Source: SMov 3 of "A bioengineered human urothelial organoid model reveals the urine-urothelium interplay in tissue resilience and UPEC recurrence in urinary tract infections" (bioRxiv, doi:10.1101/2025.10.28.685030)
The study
The authors grow primary human bladder epithelial cells (H-6215, female donors) inside a bladder-shaped channel laser-cut in a collagen I hydrogel in a microfluidic chip. The tissue lines a lumen that can be perfused with urine. They use it to study urine, mechanical stretch, and infection by uropathogenic E. coli.

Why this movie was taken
It is part of the basic description of the model, with no infection mentioned. Two syringe pumps are connected to the chip: one pushes liquid in at a constant 10 µl/min, while the other alternates in a rectangular wave between 0 and -10 µl/min (withdrawal), to imitate bladder filling and emptying. The frames are grey-scale transmitted light (apparently bright-field), with no fluorescent marker. The first frame shows the widened channel with a narrower channel on each side; the last is a closer view of one edge, so the magnification changes. Tissue age, lumen liquid, frame interval, playback speed and scale are not given.

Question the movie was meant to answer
How do the tissue and the lumen behave when the flow is cycled in this way?

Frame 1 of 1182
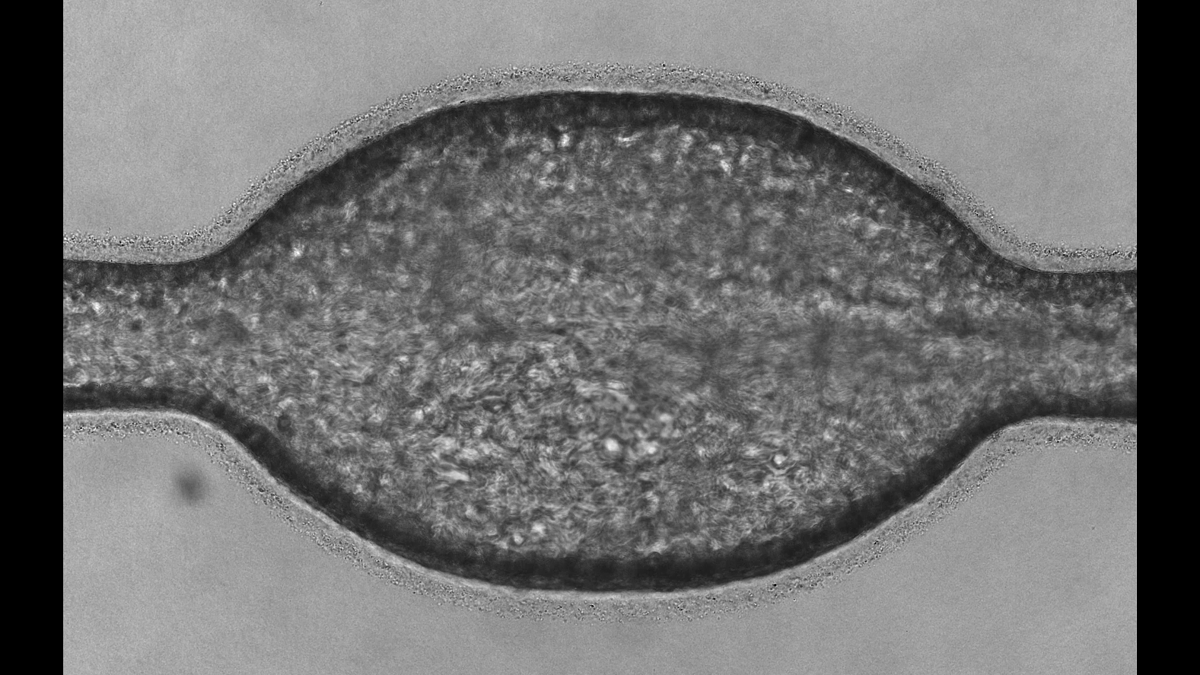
The system is a human urothelium grown as a closed lining around a bladder-shaped lumen in soft collagen I. In a native bladder, the layered epithelium keeps urine away from the tissue beneath, sealed by its tight junctions and superficial umbrella cells. It must hold that seal as the organ fills, by unfolding, flattening its cells and adding apical membrane from fusiform vesicles (PMC3299716), while the detrusor muscle empties it. This chip has no muscle, so pumps supply the force and the collagen probably provides much of the elastic recoil. Stopping withdrawal while inflow continues should raise luminal pressure and stretch the wall; restoring withdrawal should let it relax, though equal flows alone would only hold the volume steady.

Now the epithelium appears continuous along the widened chamber and both narrow channels. Its side walls, seen edge-on, form a thick, dark band because light crosses a greater depth of cells there, while the mottled texture between them is probably the floor and roof linings seen face-on. The granular rim in the gel follows the channel contour. Laser cutting may have left it, but a similar mini-bladder filmed by these authors over 15 days of growth shows no such broad rim, so collagen loosened by earlier stretching is also possible. The wall curves smoothly outward without obvious folds, gaps or detachment, but one frame cannot show whether it is filled or relaxed, nor resolve cell layers or differentiation.

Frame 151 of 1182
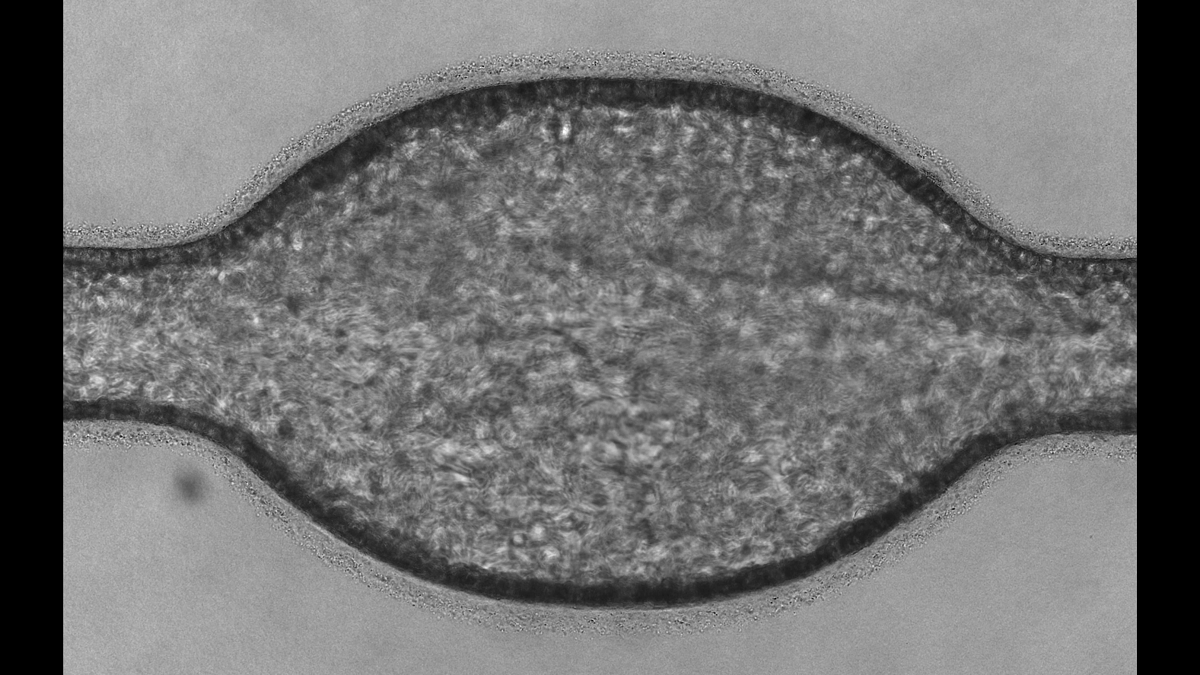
The mini-bladder is now filling: withdrawal is probably at zero while inflow continues, so luminal pressure pushes the epithelium and its collagen support outward together. The wall creeps outward from the start and then speeds up, without a sudden jump, as expected of a compliant chamber storing fluid. The chamber widens by about 6%, but the narrow channels by 17-19%, so strain across the channel is larger in the necks, and the whole lined channel is distensible.

The epithelium stretches with its substrate: the outer edge of the granular rim travels about three-quarters as far as the lining and the rim keeps most of its thickness, so collagen beyond the rim is yielding too. No gap or detachment appears. The dark edge-on band thins, consistent with cells flattening to cover more area, though a change in focus or wall tilt could contribute. The floor or roof probably bulges too, since its face-on texture blurs and rearranges late on without visible shedding. This stretch looks passive; membrane insertion and junction remodelling cannot be seen here.

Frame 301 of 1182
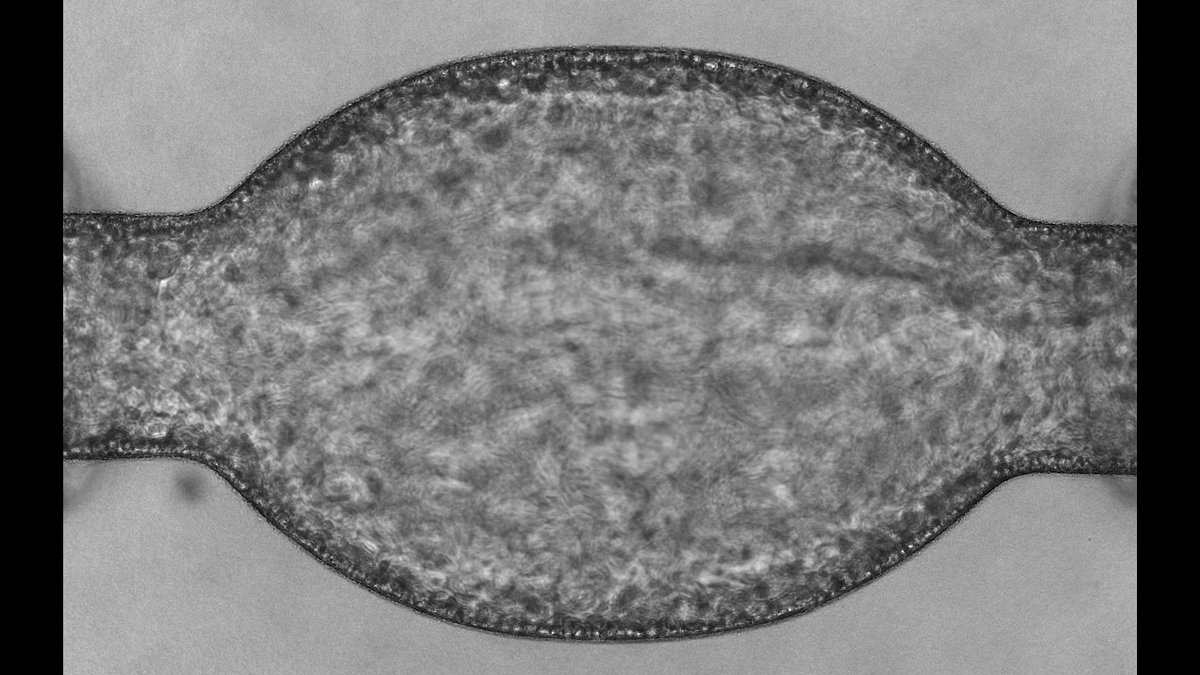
The mini-bladder keeps filling, quickly at first and then more slowly. Since the last note the chamber has widened by another 12% and the necks by just over 40%, which makes about 19% and 68% since the start, so strain across the channel remains greatest in the necks. The chamber outline then almost plateaus while the necks creep wider. Collagen may be stiffening under load, although outflow, leakage or bulging in depth could also slow sideways expansion. Increasing blur of the face-on lining favours some bulging in depth. A stained mini-bladder from the same study is flat and wide in cross-section at the chamber but rounder at the necks, so the chamber may have more room to swell in depth, out of sight here.

The epithelium now presses the granular rim into a thin line. The rim travelled with the lining earlier, but in this stage its outer edge moves only about a fifth as far, so this zone is probably a soft cushion that is compacted once the wall moves quickly, though focus contributes.

The dark edge-on lining opens into a row of cell-sized units with bright spots, consistent with cells spreading and overlapping less, or with wall tilt. The lining stays continuous, but a persistent dark crease suggests that not every fold has flattened.

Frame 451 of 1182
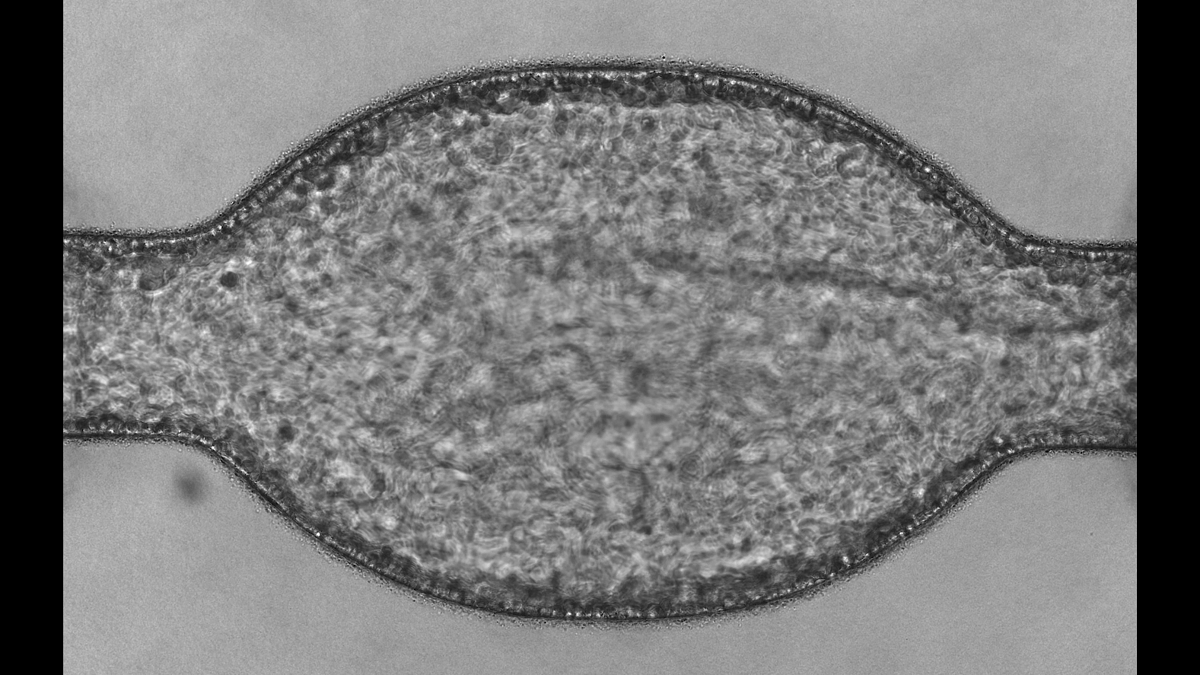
The mini-bladder passes its fullest point and begins to empty: withdrawal has probably resumed, so luminal pressure falls and the stretched collagen pulls the wall back. The chamber and necks creep slightly wider, hold, then ease inward slowly before recoiling faster. Compared with the previous note, the chamber is about 7% narrower and the necks about 17%, still wider than at the start. The more distensible necks therefore also give back the most strain.

Equal flows would not by themselves remove stored fluid, so seepage or another outlet probably contributes. Such a loss could also explain the earlier plateau. The slow onset may reflect compliance in the tubing.

The granular rim reopens around the lining, showing that its compaction is at least partly reversible. The face-on epithelium sharpens into cell-sized texture, probably as floor or roof returns toward focus, supporting bulging in depth. The dark crease narrows and now extends into one neck, perhaps surplus lining refolding. No detachment is visible.

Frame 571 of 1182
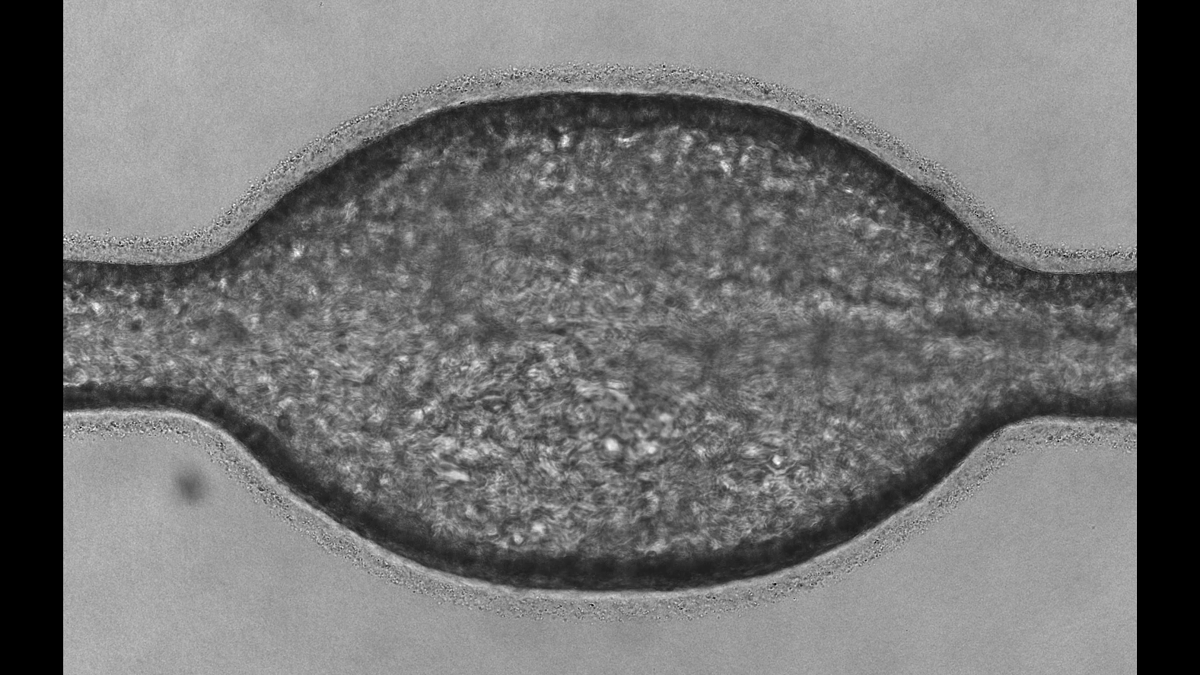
The mini-bladder completes its emptying: stored elastic energy in the collagen probably drives a quick recoil that slows and stops, as expected when luminal pressure approaches a new balance. The chamber becomes about 11% narrower and the necks about 30%, so the necks again undergo the larger strain. Just before the end, both are within about 1-3% of their opening width, so frame 1 showed a nearly emptied lumen. The last few frames jump to a held image that matches frame 1 and add no further recoil.

The granular rim widens fully while its outer edge moves only about a quarter as far as the lining, supporting a soft, reversible cushion. At the same lumen width the rim is thinner now than it was during filling, so its re-expansion lags and is not purely elastic; slow return of water into the gel could explain this. The edge-on epithelium thickens from a row of distinct units into a dense, dark band, consistent with cells becoming taller and overlapping more, though wall tilt may add to this.

Face-on cells first sharpen and creases lengthen along the midline toward one neck, probably as surplus lining buckles. Both then blur while the rim stays sharp, suggesting that the floor or roof moves in depth. The lining remains continuous.

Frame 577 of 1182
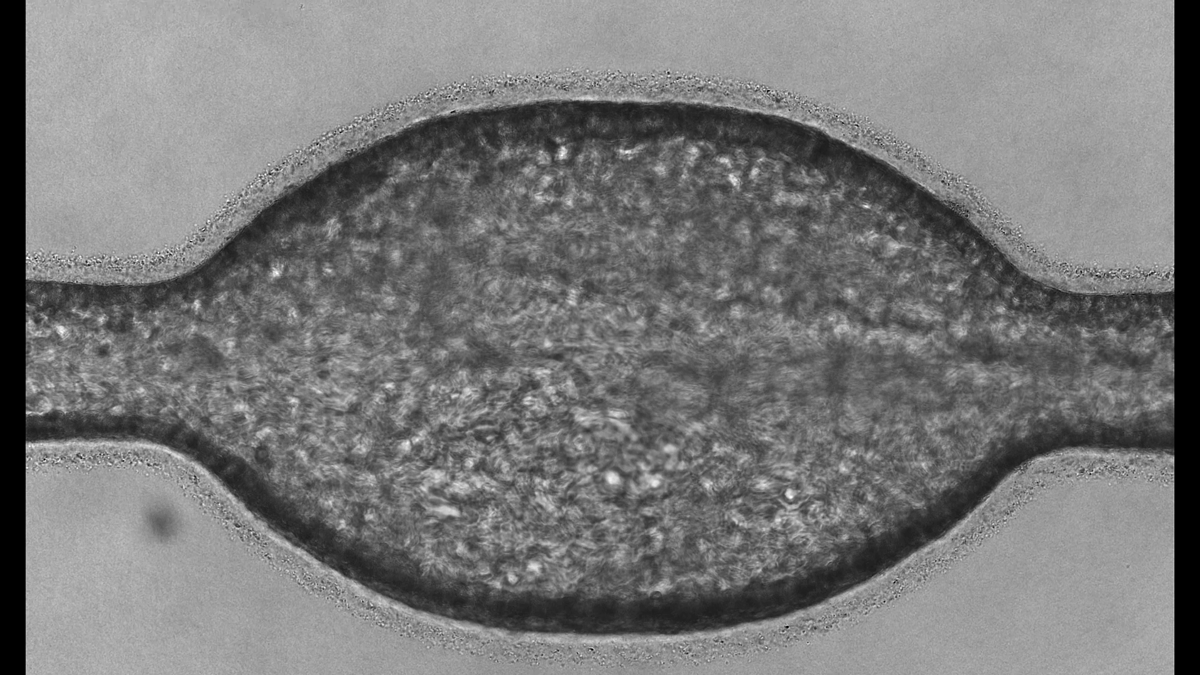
The mini-bladder shows no new behaviour here, because these frames enlarge one held image of the emptied state that matches the opening frame. Chamber, necks, granular rim and the fixed speck in the gel all scale together by roughly 7%, and the same face-on cells keep their relative positions. Real filling looked different in this tissue: the necks widened proportionally more than the chamber, the collagen rim was compacted and the dark edge-on epithelium thinned.

The picture does show the relaxed tissue's form: an open rim, a thick and continuous edge-on lining, and midline creases toward one neck. The tissue's steadiness cannot be read from a held image, so it does not show that luminal pressure and recoil are in balance. Nor can it show whether the epithelium remodels at this smaller size or whether the creases would smooth out with time.

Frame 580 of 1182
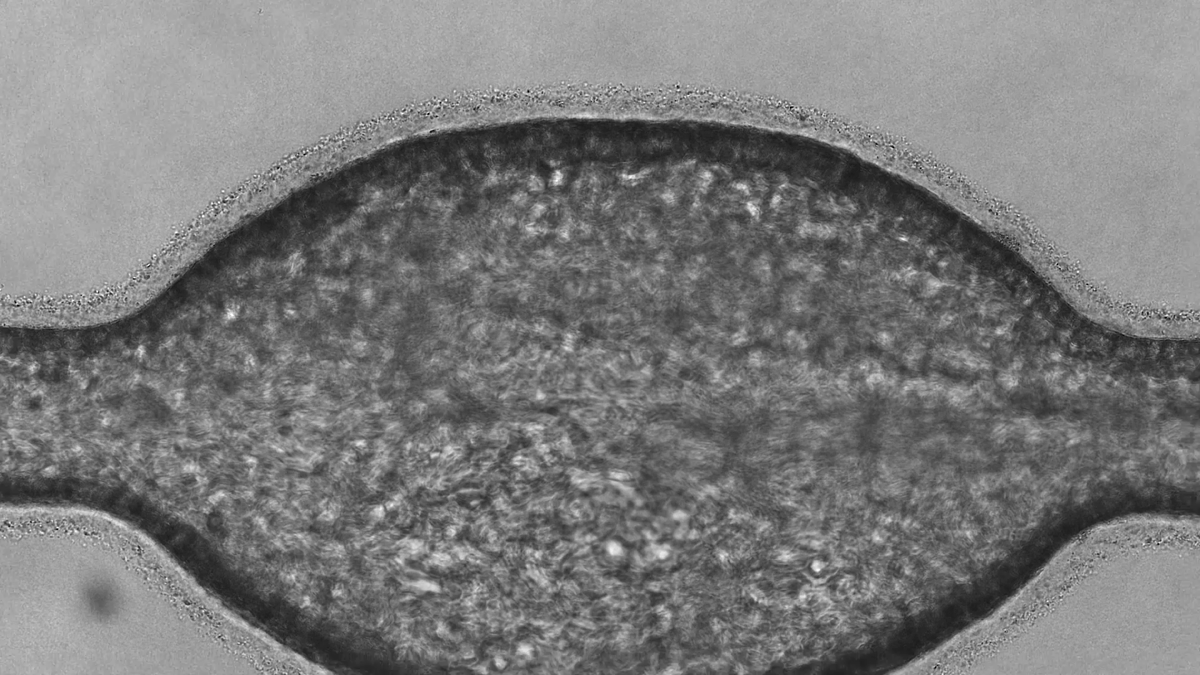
The mini-bladder is still seen in the same emptied state, enlarged further. The lining, both necks, the granular collagen rim and the fixed speck in the gel all enlarge together by roughly 13-14%, and the same face-on cells and midline creases keep their arrangement. Nothing here reports filling, recoil or cell movement, and because the picture is essentially a held copy of the opening state, its stillness is not evidence of mechanical balance.

The larger view shows the edge-on lining thick and continuous through the curve from chamber to neck, with the collagen rim open outside it. Filling would have thinned that lining and compacted the rim, as it did earlier. The pump state, luminal pressure and any slow relaxation of cells or collagen cannot be read from these frames.

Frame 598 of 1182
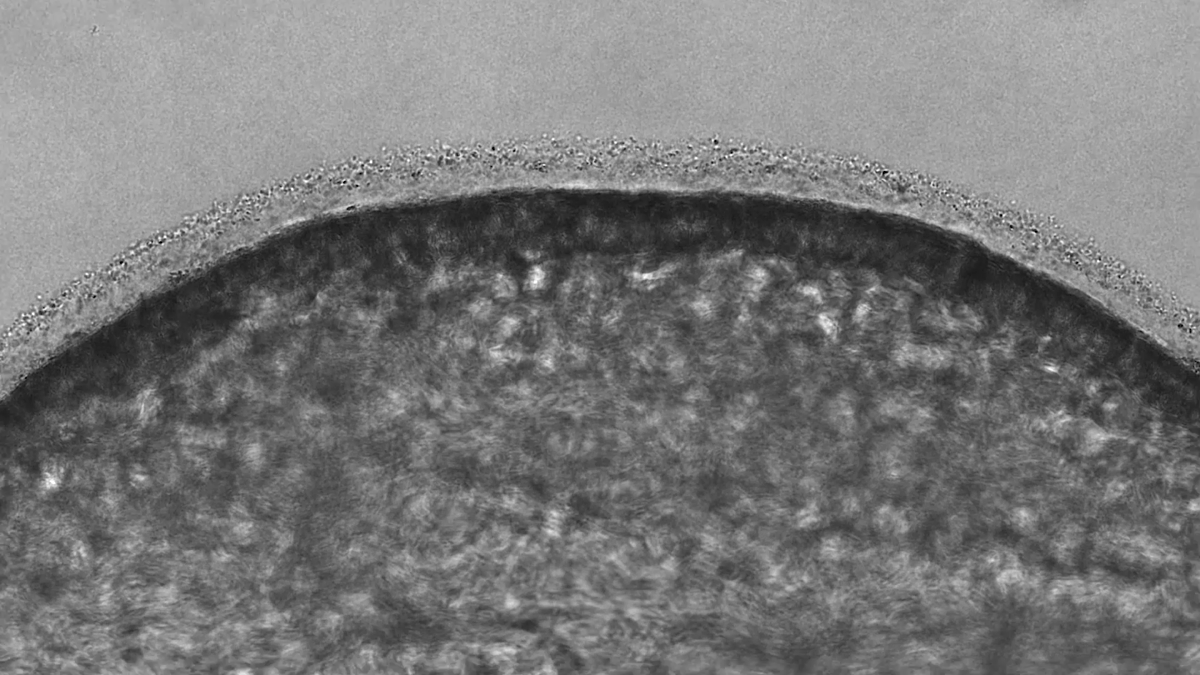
The mini-bladder remains in the emptied state of the opening frames, enlarged by a further 1.6-fold or so, with no filling, recoil or cell rearrangement resolvable. The edge-on epithelium, the collagen rim and the spacing between the same bright face-on cells all enlarge together, so the lining is not being strained. With both necks now out of view, further stretch will have to be read from the chamber wall alone.

At this scale the relaxed epithelium has a smooth, unbroken basal edge, whereas its lumen-side border is uneven, with bright, rounded cells or cell groups beside it. That unevenness probably reflects cells crowded together at low stretch, though projection through the curved wall contributes, so band thickness cannot be counted as cell layers. The open rim has a smoother inner zone against the epithelium and a granular outer zone. The smoother zone could be softened collagen, matrix laid down by the cells or a thin fluid space left when the lining recoiled; this image cannot separate these, so firm attachment of the lining to the gel is not proven here.

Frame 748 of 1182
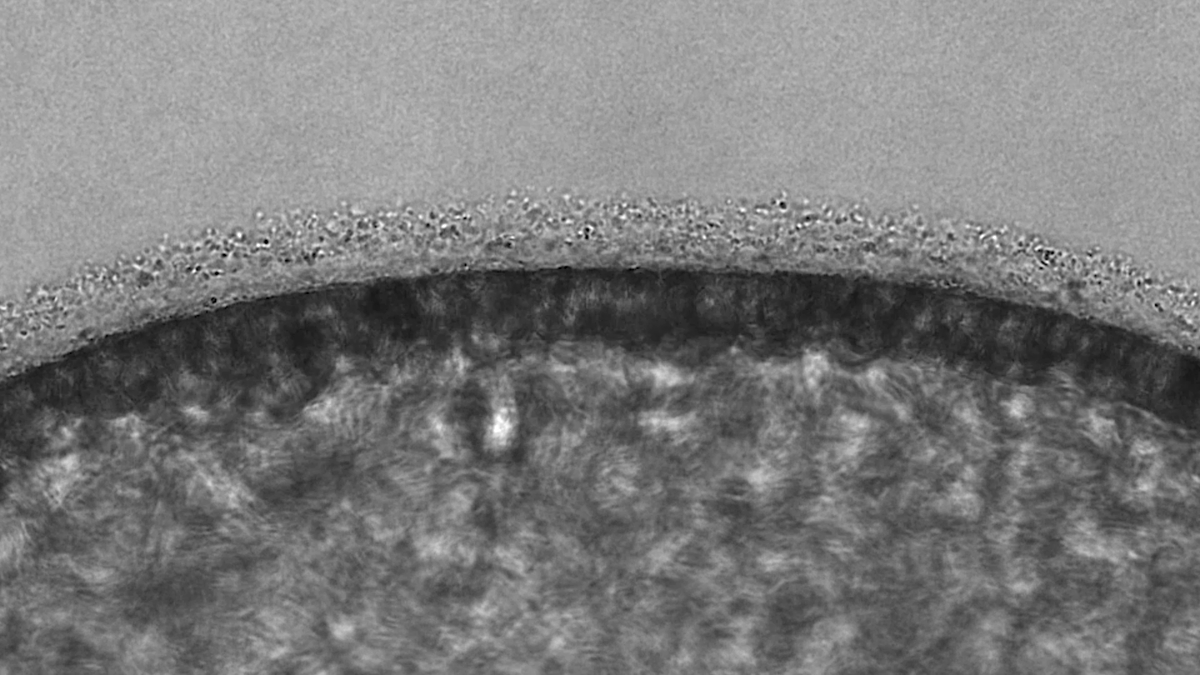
The mini-bladder's filling is now shown again at closer range: the same cells pass through the same positions in the same order as in the opening frames, so this is the first stroke enlarged, not a second one. Withdrawal has probably stopped, so inflow raises luminal pressure and pushes the wall outward. Once the zoom ends, the wall creeps outward and then speeds up, which fits compliance in the tubing or gel being taken up first.

The epithelium's basal edge advances toward the gel and the granular rim narrows by roughly a tenth. The rim's outer edge covers about three-quarters of the wall's distance, so in this early phase collagen beyond the rim yields and the rim is mostly carried along.

The dark edge-on lining thins by about a fifth and begins to separate into cell-sized units. A bright cell beside it moves outward less than the basal edge, so the side wall is probably tilting or unfolding as well as flattening. Two such cells keep their spacing along the wall, suggesting little lengthwise stretch here so far. The face-on lining blurs, again consistent with bulging in depth.

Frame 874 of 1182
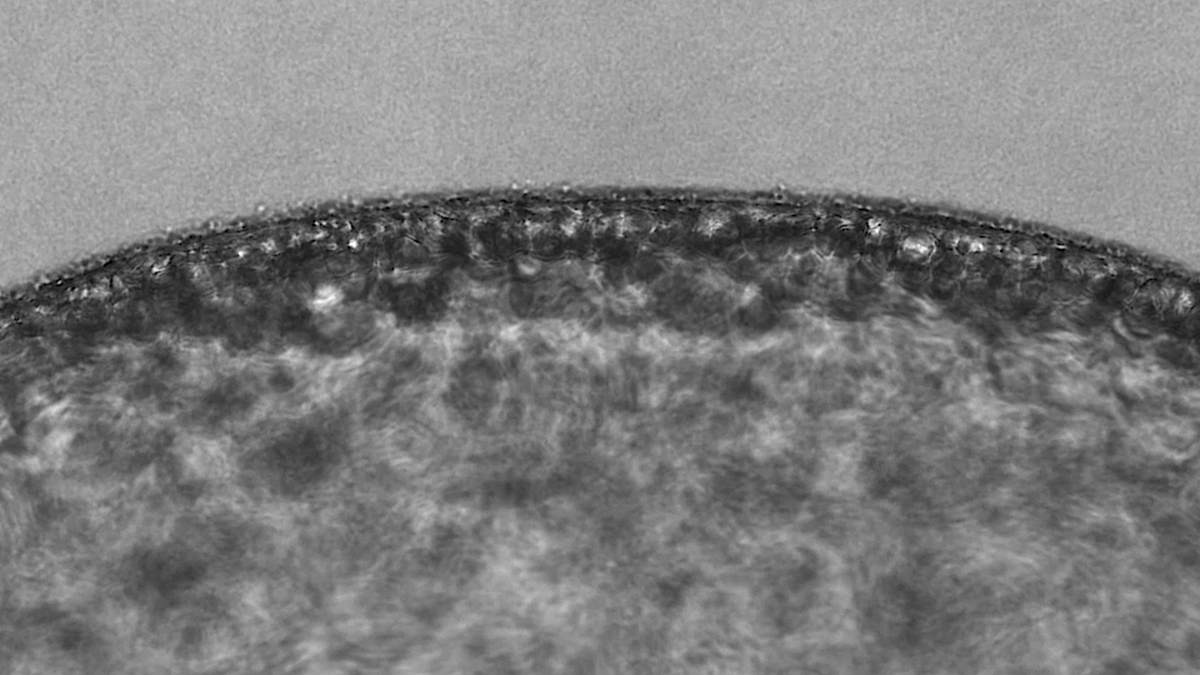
The mini-bladder completes most of its filling stroke, seen here closer up: the lining advances rapidly, then slows to almost a standstill. Rising luminal pressure is probably now balanced by collagen resistance, with seepage again possible. Because this is the same stroke enlarged, the near-plateau adds detail but not a repeat.

The epithelium closes the smooth inner zone of the rim first and then crushes the granular part, leaving the rim at roughly a quarter of its earlier width. The rim's outer edge moves only about a tenth as far as the basal edge. Beyond the early phase, then, the rim absorbs most of this displacement, whereas at first rim and lining moved outward together.

The edge-on lining opens from a dense band into rounded, cell-sized units, but its projected width grows because the basal edge outruns the lumen-side border. Wall tilting or unfolding therefore contributes strongly, and cell flattening cannot be measured here. The bright face-on cell stays nearly in place and fades, probably because the floor or roof bulges out of focus. No tear or detachment is visible.

